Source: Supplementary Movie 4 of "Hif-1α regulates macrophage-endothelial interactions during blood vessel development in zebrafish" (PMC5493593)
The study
The authors use zebrafish embryos, including hif-1α mutants and embryos with macrophages ablated, to ask whether the hypoxia-responsive factor Hif-1α and macrophages have a role in blood vessel development and in vessel repair.

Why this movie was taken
It is part of the description of normal development of the dorsal longitudinal anastomotic vessel (DLAV) plexus in the trunk. The embryo is wild type and untreated, Tg(kdrl:EGFP);Tg(mpeg:mCherry): endothelial cells (vessels) are green, macrophages are red. Single panel, lateral view, live anaesthetised embryo in agarose at 28 °C. Each frame is a maximal intensity projection of a confocal z-stack, so objects at different depths can appear overlaid. Filming starts at 58 hours post fertilization. The methods give one stack every 30 min for up to about 16 h for time-lapses in general; the exact interval and end time of this file are unsure, and some frames are repeats. No clock or scale bar is visible in the first and last frames.

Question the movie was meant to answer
How do the DLAV vessels change, if at all, over this period, and where are macrophages relative to them?

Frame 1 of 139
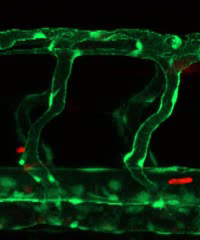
The trunk circulation of this wild-type embryo is already a connected set of tubes. Endothelial cells, marked by kdrl:EGFP, line the dorsal aorta and, beneath it, the posterior cardinal vein. Intersegmental vessels climb between the somites to the DLAV above the neural tube, linking it to these axial vessels. From other work, intersegmental sprouts meet dorsally and fuse into paired left and right DLAVs, which cross-connect into a plexus; endothelial migration, sprouting, pruning and blood flow can all remodel it. Macrophages can help vessels join or clear dying cells, and the study asks whether they and Hif-1α matter here. This untreated embryo supplies the normal baseline.

At 58 hpf, the two nearer intersegmental vessels have thin walls around wide, dark interiors, so they are lumenized; the brighter swellings are probably endothelial cell bodies around nuclei. The DLAV is already a plexus, its channels joining and separating around narrow slits, and dimmer contralateral vessels show through the projection. Macrophages are sparse: one lies beside the base of an intersegmental vessel, a fainter signal sits where the other meets the DLAV, and a rod-shaped one overlies the aorta. Depth overlap means true contact is unproven, and one frame cannot show whether they act on the vessels.

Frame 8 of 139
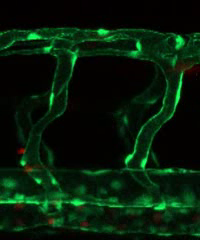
The DLAV plexus keeps its basic layout while the endothelial cells in its walls rearrange. The main channels and the long slit between the two nearer intersegmental vessels persist, with no clear new sprout or lost connection. Several bright endothelial cell bodies have shifted, though. One on the DLAV roof between these vessels has moved along the wall and become more compact, and another, at the junction with one intersegmental vessel, now extends down that vessel's wall. Endothelial cells can slide or reshape within a perfused tube while their junctions keep it sealed, so this is probably local redistribution of cells, with part of the shift due to trunk growth or drift.

The macrophages beside one intersegmental base and at the other vessel's DLAV junction stay close to where they were, the latter looking thinner. The rod-shaped cell in the aorta is gone; I earlier said it overlay the aorta, but it was more likely an mpeg-positive cell carried in the blood and stretched by scanning. Several small, round mpeg-positive cells have instead appeared over the cardinal vein, probably passing blood cells. Staying near a vessel does not show that macrophages drive these shifts.

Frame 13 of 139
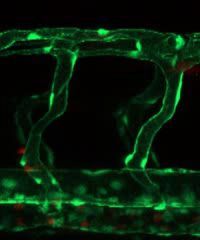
The vessels and macrophages did not visibly change over this interval. The DLAV channels, the slit between the two nearer intersegmental vessels and every bright endothelial cell body in the walls match the previous frame. The macrophages at the intersegmental base and at the DLAV junction also keep the same place and outline.

Even the small mpeg-positive signals over the posterior cardinal vein stay put. Some of these could be cells inside the vein, where flow should carry loose ones away, although cells attached to the wall or sitting in the tissue around it could remain. With such an exact match throughout, this is most likely the same stack repeated, with little or no developmental time passing. It therefore cannot be counted as evidence that the plexus has stopped remodelling or that these macrophages are resident at the vessels.

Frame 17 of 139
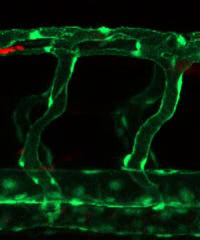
A macrophage has arrived at the DLAV in one step, with the following frames repeating that stack. Its bright mpeg:mCherry signal is drawn out along the plexus, over the lower channel and slit beyond the intersegmental vessel with macrophages at its base. It may be crawling along the outside of the vessel or be a blood-borne cell caught in passing; the projection cannot separate these, and the repeats do not show that it lingers.

Near that vessel's base, one mpeg-positive signal has dimmed and another now lies across the vessel, consistent with macrophages moving through the tissue. Most small signals over the cardinal vein have disappeared, which favours loose or weakly attached cells over residents.

Endothelial cells keep redistributing within open tubes: the cell body at this vessel's DLAV junction has moved down its wall, and another midway along has become more compact. These shifts occur without a macrophage visibly beside them, and the plexus shows no clear new or lost connection.

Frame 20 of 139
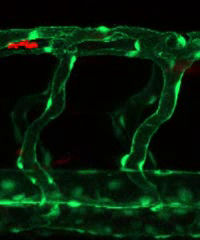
The macrophage at the DLAV is probably crawling along the plexus: it has advanced toward the nearby intersegmental junction and now lies fully in view, a lobed body within the slit between the upper and lower channels. Only part of it was visible before, so whether it also contracted is unknown. Its presence in successive distinct stacks weakens my earlier suggestion of a blood-borne cell caught in passing, since flow should have swept it away. It now sits close to endothelial cell bodies on both channels, but contact remains unproven and neither channel has broken or fused.

Endothelial cells nearby keep adjusting. The cell body at the top of that intersegmental vessel has become more compact, and the fold midway down the tube has shortened while the lumen stays open. At the same vessel's venous end, the ring of kdrl-positive wall has lost its loop outline, leaving a compact body and thin strand, so this connection may be remodelling with no macrophage evident there. Near the base, one mpeg signal has faded from the vessel while another brightens in the adjacent tissue, perhaps one migrating cell.

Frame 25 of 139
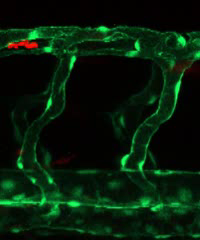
The vessels and macrophages show no real change here. The macrophage in the DLAV slit keeps the same lobed outline beside the same endothelial cell bodies, and the signals near the intersegmental base and at the other vessel's DLAV junction also stay put. Every endothelial cell body in the intersegmental walls, aorta and vein matches too.

Macrophages in zebrafish tissue usually reshape their protrusions within minutes, so an outline this fixed most likely means the same stack is being repeated, with little or no developmental time passing. The match therefore does not show that this macrophage has settled at the plexus. The case for crawling still rests on only two distinct stacks and assumes that both show the same cell. Likewise, the compact body and thin strand at the intersegmental vessel's venous end cannot yet be called a lasting change in that connection.

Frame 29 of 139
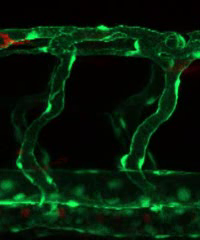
The macrophage at the DLAV has probably turned back, which fits patrolling along the plexus better than steady progress toward the intersegmental junction. In one step, followed by repeats of the same stack, its body has moved away from the junction and spread over the upper channel, leaving a thin process in the slit pointing back. If this is the same cell, it has now stayed near the plexus through three distinct stacks, further favouring crawling over transport in blood. The channels beside it remain open and separate.

Endothelial cells keep reshaping without a macrophage visibly alongside. Midway down the nearby intersegmental vessel, a cell body has slid slightly toward the aorta. The slanting fold at this level, present since the start, now reaches out from near that cell body instead of hanging from the opposite wall. It is probably a cell edge or wall fold being drawn along as the cells move; the projection cannot show whether it spans the lumen.

Dim mpeg signals have reappeared over the cardinal vein, consistent with circulating or loosely attached cells, while the signal at the other vessel's DLAV junction persists.

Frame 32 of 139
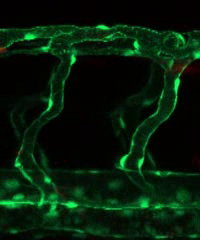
The macrophage at the DLAV has kept moving away from the intersegmental junction: only a short mpeg:mCherry-positive piece remains, low in the slit at the limit of view. This fits patrolling along the plexus, and the exposed slit is still open between two intact channels, so its passage left no visible break or fusion.

Endothelial cells continue small adjustments without it. The roof cell body beside the slit has slid slightly away from the junction and flattened, and the one at the top of the intersegmental vessel has shortened. The slanting fold midway down that vessel, seen in every earlier stack, has all but gone, so the cell edge or fold behind it has probably settled into the wall rather than forming a lasting partition. Above the other intersegmental vessel, a small kdrl-positive loop has flattened, perhaps a gap narrowing between channels, though the projection cannot establish fusion.

The mpeg signals over the cardinal vein have vanished again, favouring passing cells, whereas those along the first vessel's lower wall and at the other DLAV junction persist. A faint new streak lies near the first vessel's venous end.

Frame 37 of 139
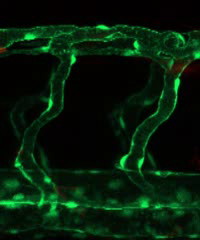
The vessels and macrophages show no real change over this interval. The remaining piece of macrophage low in the DLAV slit, the mpeg signal at the other DLAV junction and the faint streak near the first vessel's venous end all keep their place and shape. The endothelial cell bodies also match, including the pair flanking the open lumen where the second intersegmental vessel reaches the aortic roof and its thin walls continue across the aorta.

Even the soft, rounded kdrl-positive cells over the aorta and vein are fixed, so this is most likely the same stack repeated, with little or no developmental time passing; slight differences in the faint mpeg signal over the cardinal vein are within compression noise. The match therefore cannot show that the macrophage has paused at the plexus or that the new streak is a settled cell. Nor does it show whether the flattened loop above the second vessel is closing for good.

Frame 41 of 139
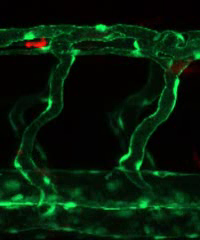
A macrophage is back in the DLAV slit beside the first intersegmental junction, which supports patrolling back and forth rather than departure. In a single step, then repeated, a compact lobed mpeg:mCherry body with a short upward process replaces the fragment at the limit of view. It could be the same cell returning or a second one. It lies against endothelial cell bodies above and below, yet the slit stays open and both channels intact, so nothing here shows it joining or cutting vessels.

Endothelial cells again reshape with and without a macrophage near. The cell body at the top of that vessel now spreads onto the DLAV floor, and one at the second vessel's base has stretched up the wall. At the first vessel's venous end, kdrl-positive wall has curved into a crescent again, so the loop loss I noted earlier was probably not permanent pruning.

The faint mpeg streak there has been replaced by a dim signal higher up, perhaps the same migrating cell. The dim signal at the second DLAV junction has barely changed place or outline in any stack, unlike the crawling cell, so it may be a settled cell out of focus or pigment autofluorescence rather than an active macrophage.

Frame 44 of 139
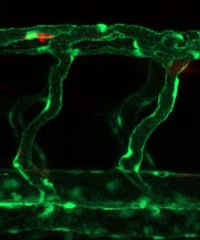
The macrophage has climbed from the DLAV slit onto the upper channel, continuing its movement around the plexus if this is the same cell. Its body now lies flattened along that channel's wall, overlapping a bright endothelial cell body. This could be close contact, but a depth projection can also produce the overlap. The slit it left is still open between two intact channels.

The endothelial cell body that was beneath it has spread along the lower channel, away from the intersegmental junction. Elsewhere, the cell on the second vessel's basal wall has drawn up into a compact body with no macrophage evident beside it, so macrophage proximity does not account for all these shape changes. The first vessel's neck is more sharply indented, yet its lumen remains open.

The crescent at its venous end is lumpy and compact again, suggesting fluctuating wall shape rather than progressive pruning. A small kdrl-positive hook has appeared beneath the aortic floor, perhaps an endothelial process or an emerging blood progenitor.

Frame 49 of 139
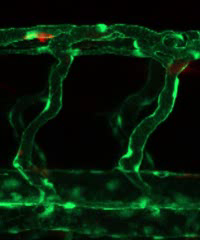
The vessels and macrophages show no real change, so this is most likely the same stack repeated, with little or no developmental time passing. The macrophage keeps the same flattened outline over the upper DLAV channel, which therefore does not show that it has paused there or formed a stable contact with the endothelial cell body it overlaps. The slit below it, the indented neck of the first intersegmental vessel and the dim mpeg signal at the second DLAV junction also match.

The second vessel's thin kdrl-positive walls continue obliquely across the aorta toward the vein, so its connection may be venous or still shared between the two. In other zebrafish work, most intersegmental vessels pass through such a three-way link to aorta and vein before losing one branch (PMC6737902). The hook beneath the aortic floor lies near the lower end of these walls, so it may belong to that connection rather than to an emerging blood progenitor. The projection cannot show which lumen is continuous.

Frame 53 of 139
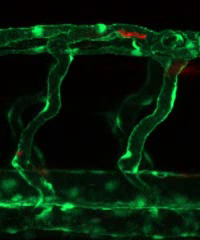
The macrophage has left the upper DLAV channel beyond the first intersegmental vessel, and an mpeg-positive cell now stretches along the upper channel between the two vessels. This could be the same macrophage, having crawled most of an intersegmental interval, which is feasible if about 30 minutes passed. A second cell is equally plausible: its straight, rod-like shape resembles the cell lost from the aorta early on, so it may be in the bloodstream. The move occurs in one step before the stack repeats, so its path is unknown.

The endothelial cell body formerly overlapped by the macrophage has rounded up on the roof, while the channels and slit persist, so the visit left no evident break or fusion. On the second vessel, a long cell body has slid down the wall toward the aorta, away from the macrophage signal at its DLAV junction. The small gap above that junction has narrowed, though projection prevents calling this closure.

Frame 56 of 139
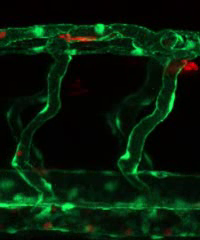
A macrophage is probably crawling along the DLAV back toward the first intersegmental junction. Its mpeg-positive body now has a lumpy end near that junction and a long tail along the wall between the upper channel and the slit. If this is the cell seen last time, its persistence weakens the bloodstream explanation, but another mpeg-positive cell farther along the plexus makes identity uncertain.

At the second DLAV junction, a bright lobed macrophage now lies just outside the vessel, beside the dim signal that was already there. It may have just arrived, or moved from a deeper plane.

Endothelial cells keep adjusting within open tubes: the long cell body on the second vessel has slid farther toward the aorta, and a curved wall now outlines the slit's end. The gap above that junction has rounded into a clear ring, so the narrowing I noted was not closure. Mpeg signals over the cardinal vein have returned, consistent with passing cells.

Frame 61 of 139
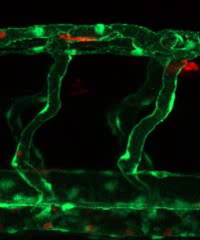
The vessels and macrophages show no real change, so this is most likely the same stack repeated, with little or no developmental time passing. The macrophage along the DLAV wall keeps its lumpy end near the first intersegmental junction and its long tail, and the bright lobed macrophage just outside the second junction keeps every lobe. Even the mpeg-positive signals over the cardinal vein stay exactly in place, although in earlier distinct stacks they came and went.

The match therefore cannot show that either macrophage has settled at the plexus, or settle whether the lobed one crawled in or came from a deeper plane. The endothelial cell bodies at the second vessel's base and its thin walls slanting across the aorta are also unchanged, which leaves open whether this vessel drains to the vein or joins the aorta. Nor does the persistence of the ring above its DLAV junction show that this gap is stable.

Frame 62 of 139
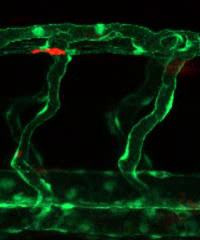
A macrophage now lies across the mouth of the first intersegmental vessel, along the lower DLAV channel, in one step from the slit's upper wall. If it is the same cell, it has crawled around the junction, continuing the patrol. However, the mpeg-positive cell farther along the plexus has also gone, so either could be the one seen here. The macrophage spans the gap between two endothelial cell bodies, but projection cannot show whether it touches them, and the tube below stays open.

The endothelial cell body beside it has drawn up into a spur along the slit's end, perhaps by cell reshaping, with part hidden by the macrophage. On the second vessel, cell bodies have stretched along the walls with no macrophage beside them, so such changes do not require one.

The bright lobed macrophage at the second junction has left, so it was a brief visitor, while the dim signal persists. The ring above has flattened but remains open. Most mpeg signals over the cardinal vein are gone, again favouring passing cells.

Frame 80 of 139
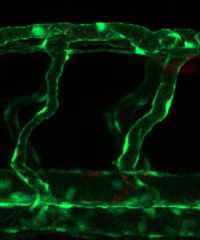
The lower DLAV channel between the two intersegmental vessels is probably regressing. Over three distinct stacks its kdrl signal falls to about half, and what was a tube becomes thin strands with dark space between them. The upper channel, whose roof has risen gradually, is now clearly the larger. Deeper contralateral vessels dim far less, so a change of depth alone is unlikely. In another zebrafish plexus, branches being pruned lose their lumen as their cells join neighbouring vessels (PMC4401649).

The macrophage across the first vessel's mouth left without a visible break there. A lobed one then appeared in the slit over the thinning channel, nearer the second junction, and went too. Thinning had begun the stack before it came, so its part in it is open. The dim signal at the second junction persists.

Endothelial cells move elsewhere as well. On the second vessel the basal cell body has slid up the wall, while another bright body has appeared just below the aortic roof, in the segment slanting toward the vein. The ring above the second junction has shrunk to a beaded outline, though it has reopened before. Both intersegmental tubes stay open, but the first is about a quarter narrower in its upper half than at the start. Faint mpeg signals along and across the aorta may be migrating or blood-borne cells.

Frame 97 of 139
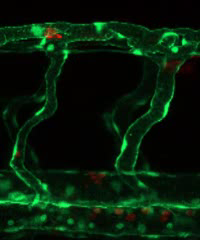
Blood cells in the cardinal vein have probably slowed or stuck to its wall. In the latest distinct stack the vein holds more discrete round cells than before: small kdrl-positive ones through its lower part and at least five mpeg-positive ones beneath its roof. Rounded mpeg-positive cells were caught there in several earlier stacks, including the one just before, so this is the strongest case of a recurring pattern. Fast cells should smear during scanning, so sharp outlines suggest stalling, adhesion, or slow rolling, in which one cell could be caught in successive planes. Bright kdrl-positive bodies of similar size lie in the upper DLAV channel and beyond the second junction in one stack, then at both junctions in the next. Changing places so quickly fits blood cells better than endothelium dividing or dying.

A macrophage first appeared on the upper DLAV channel nearer the second junction, then one lay above the first vessel's mouth beside a bright endothelial cell body. This fits patrolling, though they may be different cells.

The first intersegmental vessel has narrowed to about 60% of its starting width in its upper half but stays open. The lower DLAV channel persists only as thin strands. The ring above the second junction has widened into an arch, so my suggestion that this gap was closing is not supported.

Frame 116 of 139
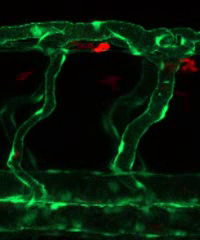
A macrophage now lies along the thinned lower DLAV strand, and the strand then fades beside it. The cell appeared in the slit as a thin streak just over the strand, became lobed, then drew into a compact body at nearly the same place midway between the vessels, so it changed shape more than position. The strand stayed continuous at first, but in the latest stack it is barely visible on the second-vessel side of the macrophage, where the cell had just lain. The macrophage might be helping to detach or clear it, but the strand was thinning long before, and projection leaves contact unproven. A second, dimmer mpeg-positive cell appeared beside the first junction; the dim signal now trailing the compact body is probably that cell rather than a retracting rear.

A lobed macrophage has also gathered just outside the second junction, while a branched one beside it came and went.

The discrete round cells left the cardinal vein in the next distinct stack, together with the round kdrl-positive bodies at the DLAV junctions, so any stall was brief and those bodies were probably blood cells.

Endothelial cells have stretched into a continuous bright wall at the slit's end, and the arch above the second junction looks more like a ring. Small kdrl-positive flecks inside the second vessel could be cell edges or passing cells; its lumen stays open.

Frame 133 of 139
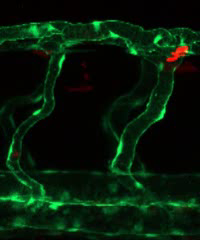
The lower DLAV strand is withdrawing from its second-vessel end toward the first vessel. Over two distinct stacks it shortens from about two thirds of the gap to under half, with dark space where the macrophage in the slit had lain. This is probably the last link of a pruned segment letting go. Deeper vessels dim too, so part of the fading could be loss of depth, but that would not easily explain loss from one end. A kdrl-positive sheet has spread beneath the upper channel's floor at the first junction, perhaps a cell joining that channel.

Macrophages meanwhile concentrate at the second DLAV junction, probably by crawling there from nearby. The slit loses its compact macrophage as lobed mpeg signal spreads across this vessel's mouth and a small round mpeg-positive body appears in the ring above. In the next distinct stack, the round body has gone and a bright, elongated macrophage lies obliquely over the junction. The slit cell may have joined those already there, but identities cannot be followed; the round body could be another macrophage or a blood-borne cell.

The ring stays open, although its far wall has thinned and its near cell body is more compact. At the first junction, the bright wall has broken up and a cell body now sits on the roof. Most flecks in the second vessel have faded, and both intersegmental lumens remain open.

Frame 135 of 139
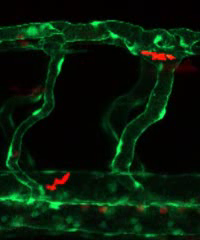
The macrophage at the second DLAV junction is probably still crawling on the vessel. In one step, then a repeat, its elongated body has swung from an oblique position on the far side to lie across the intersegmental mouth, with one end toward the first vessel. The uncovered endothelial cell body and the ring's floor are intact, and the tube below stays open, so its passage left no visible break or constriction.

The lower DLAV strand is now a stub reaching about 40% of the way from the first vessel, with no bright macrophage beside it. The first intersegmental vessel stays narrow, at about 60% of its starting width in its upper half.

Discrete round kdrl-positive cells are again visible in the cardinal vein, with mpeg-positive ones lined up beneath its roof, as in several earlier stacks. The recurrence suggests that blood cells intermittently slow, roll along or adhere to the wall, rather than one isolated stall. A bright, stepped mpeg-positive cell now overlies the aorta beside the first vessel's base; it may be blood-borne and moving during scanning, or a macrophage outside the aorta.

Endothelial cells keep reshaping away from bright macrophages: the roof cell between the vessels has flattened, and a cell body near the first junction has rounded up.

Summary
Endothelial cells maintain open tubes linking the axial vessels to the DLAV, yet keep sliding and reshaping within the walls. The file holds 23 distinct stacks, each repeated for about six frames. If they are 30 min apart, it runs from 58 to about 69 hpf; the interval is not confirmed.

At first, upper and lower DLAV channels flanked a long slit between the two intersegmental vessels. The upper channel grew about 1.7-fold taller. From about 63.5 hpf (frame 68) the lower one lost its tube form and became thin strands. From about 67.5 hpf (frame 116) the remaining strand disappeared from its second-vessel end, leaving a stub by frame 135. This segment was probably pruned.

Macrophages visited the plexus repeatedly from about 59 hpf (frame 17), changing shape and position between stacks, which fits crawling. Endothelial cells also reshaped where no macrophage was evident. Flow probably carried many of the cells seen in the vein.

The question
The movie answers this partly. The DLAV plexus simplifies between these vessels: compare frames 1, 80, 116 and 135. Loss of the tube followed by shortening resembles pruning in another zebrafish plexus (PMC4401649). Deeper vessels dimmed only late, so focus may add to the final fading but does not explain the earlier thinning.

Macrophages lie in the slit or over its channels in frames 25, 44 and 62, and at the second junction in frame 135. One lay over the thinning channel in frame 77, and another over the strand in frames 104–116, just as its second-vessel end faded. Macrophages are therefore mostly transient neighbours, with one visit coinciding with the break. Thinning began without a macrophage evident on that segment, contact is unproven, and one untreated embryo cannot show cause. A small mpeg-positive spot on the first vessel's lower wall is nearly always present and may be a resident cell. The diffuse signal at the second junction barely changes and could be autofluorescence.

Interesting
The first intersegmental vessel narrows by about 40% in its upper half, mostly before frame 97, while the second keeps or slightly increases its width. With the lower channel regressing and the upper one enlarging, flow may be shifting between routes. I am fairly sure of the widths, less of the cause; measuring diameters in three dimensions while tracking labelled red cells would test it.

The second vessel's walls initially slant across the aorta toward the vein; a bright cell body appears in that segment by frame 69 and one wall fades, though traces remain. It may be resolving a mixed connection in favour of the aorta: most intersegmental vessels pass through a three-way link before losing one branch (PMC6737902). Confidence is low; angiography and flow direction could establish its identity.

Discrete mpeg-positive cells appear in the vein repeatedly (frames 8, 29, 56, 89, 97, 135), most with round kdrl-positive ones in frame 97. Flow may slow intermittently, cells may adhere, or one rolling cell may be caught in several planes; some kdrl-positive ones could be blood progenitors that inherited EGFP. Twice the usual anaesthetic dose slows heart and flow in zebrafish (PMC6737902), so anaesthesia might contribute. The recurrence is visible, the explanation a guess. Fast imaging with heartbeat recording and a runx1 or cd41 reporter would separate these.

